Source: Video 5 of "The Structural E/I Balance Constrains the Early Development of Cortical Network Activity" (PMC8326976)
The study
The authors grow networks of dissociated embryonic rat cortical neurons with different shares of GABAergic interneurons, and follow cell numbers, synaptic currents and spontaneous activity over four weeks.

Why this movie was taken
It is one of six example recordings (low, medium and high interneuron content, at 14 or 28 days in vitro). This is the high-interneuron type, T45: 80 cells from the medial ganglionic eminence (E14 VGAT-Venus rats) added per 100 dorsal cortical cells (E16 wild-type rats), at 14 days in vitro. No drug is described. Cells are loaded with the calcium dye Fluo-4 AM (brighter when calcium rises), shown in grey. The added interneurons also carry Venus, a green-yellow protein; the paper does not say how much it adds to the signal. Single panel, 20x lens. Recordings were made at 1 Hz for 4 min; the clip has only about 15 distinct frames, so its real timing is unsure. No scale bar or clock.

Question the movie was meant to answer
Does calcium in these neurons change spontaneously, in which cells, and how do changes in different cells relate in time?

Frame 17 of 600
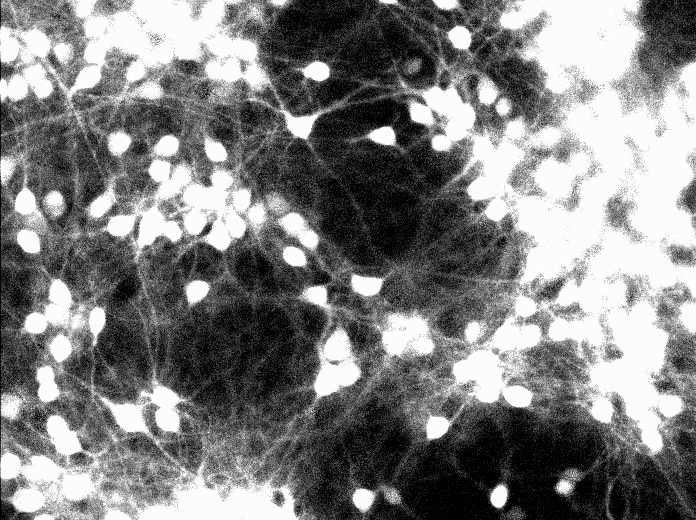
After about six quiet seconds, the network fires its first burst: dissociated rat cortical neurons, mostly glutamatergic with a large added share of GABAergic interneurons, brighten with Fluo-4 within one image. Somata in the clumps and the large aggregate, scattered single neurons, their tapering dendrites and the fine mesh of thin processes all light up together, so calcium has risen across the whole field. Each image is held for two or three frames, so at the stated 1 Hz the 600 frames are the four minutes and one frame is 0.4 s. The order in which cells were recruited within that second is not resolved.

In similar Fluo-4 cultures, nearly all neurons fire within about 200 ms in a burst, and fluorescence rises fast and falls slowly (PMC3866384). Recurrent excitation drives this: spikes open voltage-gated calcium channels, and blocking glutamate receptors reduces or suppresses the events (PMC3885603). GABA normally limits such bursts, although in young neurons with high internal chloride it can depolarise instead.

Just before the burst even the resting dye was invisible, so a baseline has probably been subtracted. The picture then shows calcium change rather than level, and steady Venus should contribute little. Most somata are saturated, which hides how much each rose. One soma beside the central clump is clearly weaker than its neighbours.

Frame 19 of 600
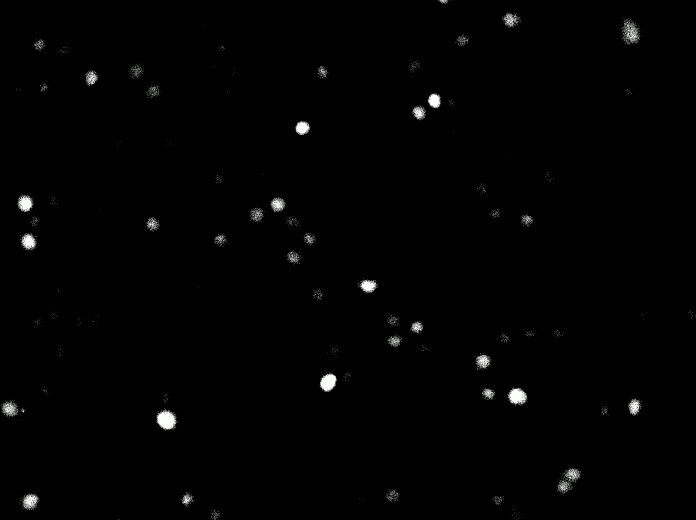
The burst is passing. One second after the whole-network rise, the neurites and aggregate no longer show, and a few dozen compact cores remain, smaller than the somata they sit in. Thin processes have a large surface for their volume and clear calcium first, so this looks like the late phase of one burst, in which the calcium signal persists or still climbs in the thick centre of some cells, probably around or in the nucleus. In hippocampal neurons somatic calcium passes freely into the nucleus and takes part in activity-dependent gene expression (PMC1950097); no nuclear marker confirms the compartment here.

The cells' order has changed. The soma beside the central clump that was weak during the shared rise is now among the brightest in its group, while many neurons that were saturated have dropped out. A uniform fall in contrast cannot do that; a later calcium rise in that cell can. Whether it is a neuron recruited late or a slower glial cell is open.

Fluo-4 signals usually take seconds to fade, so cells that dropped from saturation to black within a second have probably not emptied. If each image shows the change since a moment before, black cells are those that have stopped rising.

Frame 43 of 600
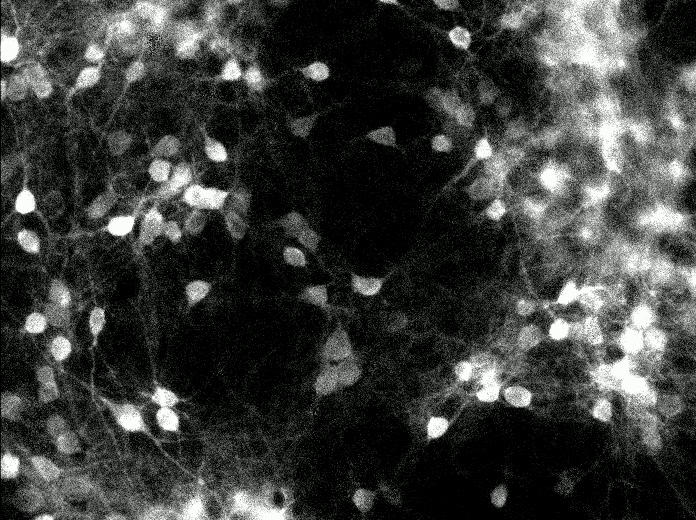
After about nine dark, quiet seconds the network bursts again, 11 s after the first burst began, so the activity recurs without any drug described. Somata, dendrites, the fine mesh and the aggregate brighten together within one image, on the same neurons as before.

The dark interval carries the recovery. Just after the first burst the remaining specks fall below their earlier level and build up again over several seconds. A picture of calcium level would do the opposite, staying bright while Fluo-4 fades; this fits a display of change, in which falling cells go blacker than resting ones. Calcium extrusion therefore probably lasts for seconds after the bright images end.

This image is weaker than the first burst and mostly unsaturated, so differences between cells show. Some neurons, with their dendrites, are already strongly bright, the dim clump bordering the central gap is only mid-grey, and a group beside it has hardly changed, although it was saturated in the first burst. The image probably caught the burst early, with strongly responding or first-recruited cells ahead of the rest. Uneven dye loading could produce part of that ranking. A steady Venus signal would not, because it should cancel out.

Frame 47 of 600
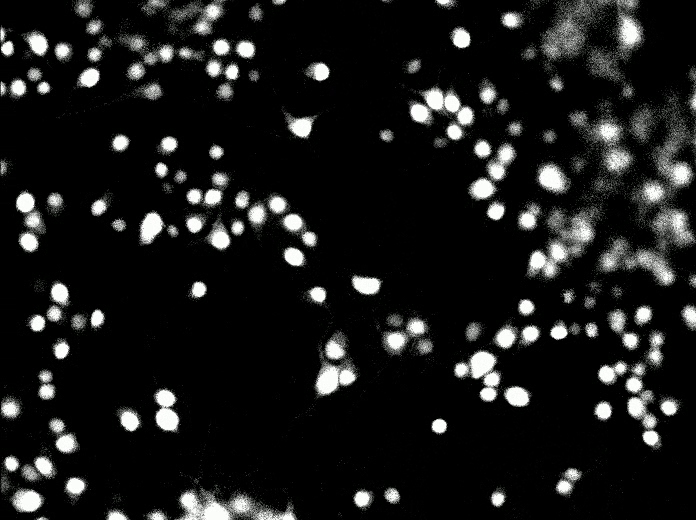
The burst moves into its late phase within one second. Cell bodies that lagged in the first image now brighten strongly, while dendrites and the fine mesh have almost stopped contributing. Well over a hundred compact cores stand out, far more than the few dozen after the first burst, perhaps because the earlier image was taken closer to this burst's start and more of the rise remained to be caught.

The dim clump bordering the central gap shows the step well: its cells were an even mid-grey a second ago and now have saturated round cores inside greyer cytoplasm with short process stumps. In isolated neurons the bright core covers roughly half the area of the soma seen in the first image. Neurites thus lead and leave, and the cell centre follows, probably including the nucleus, although a thick soma without nuclear entry could look similar.

The group beside that clump, hardly changed a second earlier, now brightens too, and so does the soma that responded late in the first burst. The whole population therefore takes part, with cell-specific differences of up to about a second in when the rise becomes visible. Sampling at 1 Hz cannot separate later firing from slower calcium build-up after simultaneous firing.

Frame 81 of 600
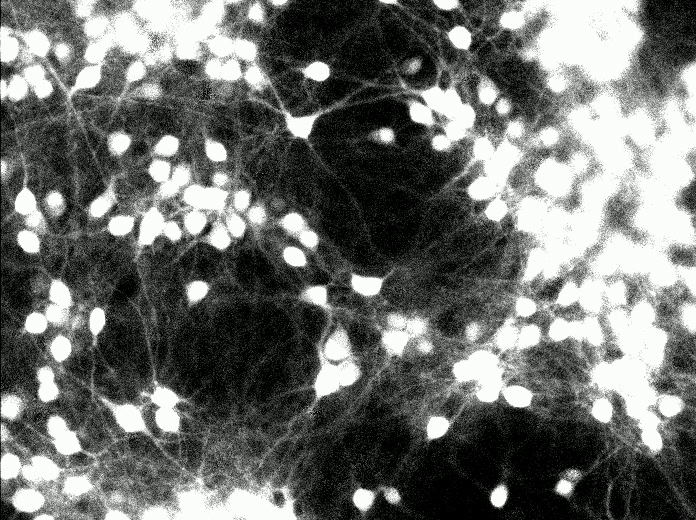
The network fires a third burst, 15 s after the second began, following about 13 s in which the field stayed dark apart from a few weak, brief spots. Dendrites, the fine axon-like mesh, the dense aggregate and nearly all the somata again brighten within one image. The same cells return each time, so the bursts recruit one stable, connected population; the gaps of 11 and 15 s are not strictly regular.

In other cultures, too, bursts alternate with intervals of sparse, uncoordinated firing (PMC3866384). The few spots seen here between bursts, at fixed places on or beside cells, could be such activity or small moving debris, and they do not build visibly into the burst.

The soma beside the central clump that lagged in both earlier bursts is weak again while its neighbours saturate, so its delay is a repeatable property of that cell. The group beside the dim clump is bright here in the first image, unlike at the second burst. That suggests this image sampled the burst somewhat later, after slower cells had joined, rather than a change in those cells' participation. Saturation hides how large each rise is, and recruitment within the second stays unresolved.

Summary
Two-week-old cortical neurons with many added interneurons form one connected network that is quiet most of the time and fires brief, field-wide bursts. If the stated 1 Hz holds, the 600 frames are 240 one-second images, each held for two or three frames. Nine bursts begin at about 6, 17, 32, 126, 131, 166, 185, 199 and 237 s, with gaps of 5 to 94 s.

Each burst starts within one image, with somata, dendrites and the fine mesh rising together. In five bursts a second image shows compact cores in the cell bodies after the neurites have dropped out; in the other four nearly everything is dark a second later. Weak first images, at frames 43 and 416, are followed by strong core images, as expected if sampling caught those bursts early.

The display probably shows change between images, not calcium level. Cells that have just burst become darker than resting cells and recover over roughly 5 to 10 s, here and in the low-interneuron recording of the same age. The black stretches therefore include slow calcium clearance, and one bright second is not the length of the calcium transient.

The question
Yes. With no drug described, calcium rises spontaneously and in near unison. Of 119 somata outside the aggregate marked in one burst, 99 to 100% also rose in each of the others. Synchrony is shown to within about a second; firing order and burst amplitude are not, because of the sampling and saturation. Three things follow in time: neurites and somata rise together, many cell centres rise or persist about a second later, then all decline. The other 14-day examples, with fewer interneurons, also show network bursts, so high interneuron content has not abolished them here; one clip of each cannot give an effect on rate. Steady Venus should cancel in such a display, but interneurons cannot be told from other cells.

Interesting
First, the core-only second images suggest that calcium builds up in or near the nucleus after each burst, which could feed activity-dependent transcription. Moderate confidence in a late somatic rise, lower that it is nuclear: in hippocampal neurons the nuclear envelope causes no measurable delay (PMC1950097). Test with a nuclear stain and raw imaging at 20 Hz or faster.

Second, the ranking of cells in weak first images repeats. Brightness at 43 and 416 is almost identically ordered (rank correlation 0.95), and the group beside the dim clump is nearly absent in both yet bright a second later. These cells could be consistent late recruits or have slower calcium build-up; dye loading may contribute. Moderate confidence that the pattern is stable, low in its cause. Test by ranking onsets in fast recordings with a red indicator alongside Venus; partial glutamate-receptor block should spread recruitment order but leave dye-loading ranks.

Third, one soma beside the central clump lags in most bursts, weak in several first images and bright in the second when there is one. It may be a late neuron or a glial cell that responds to the network. Test with raw traces and later neuronal and glial staining.

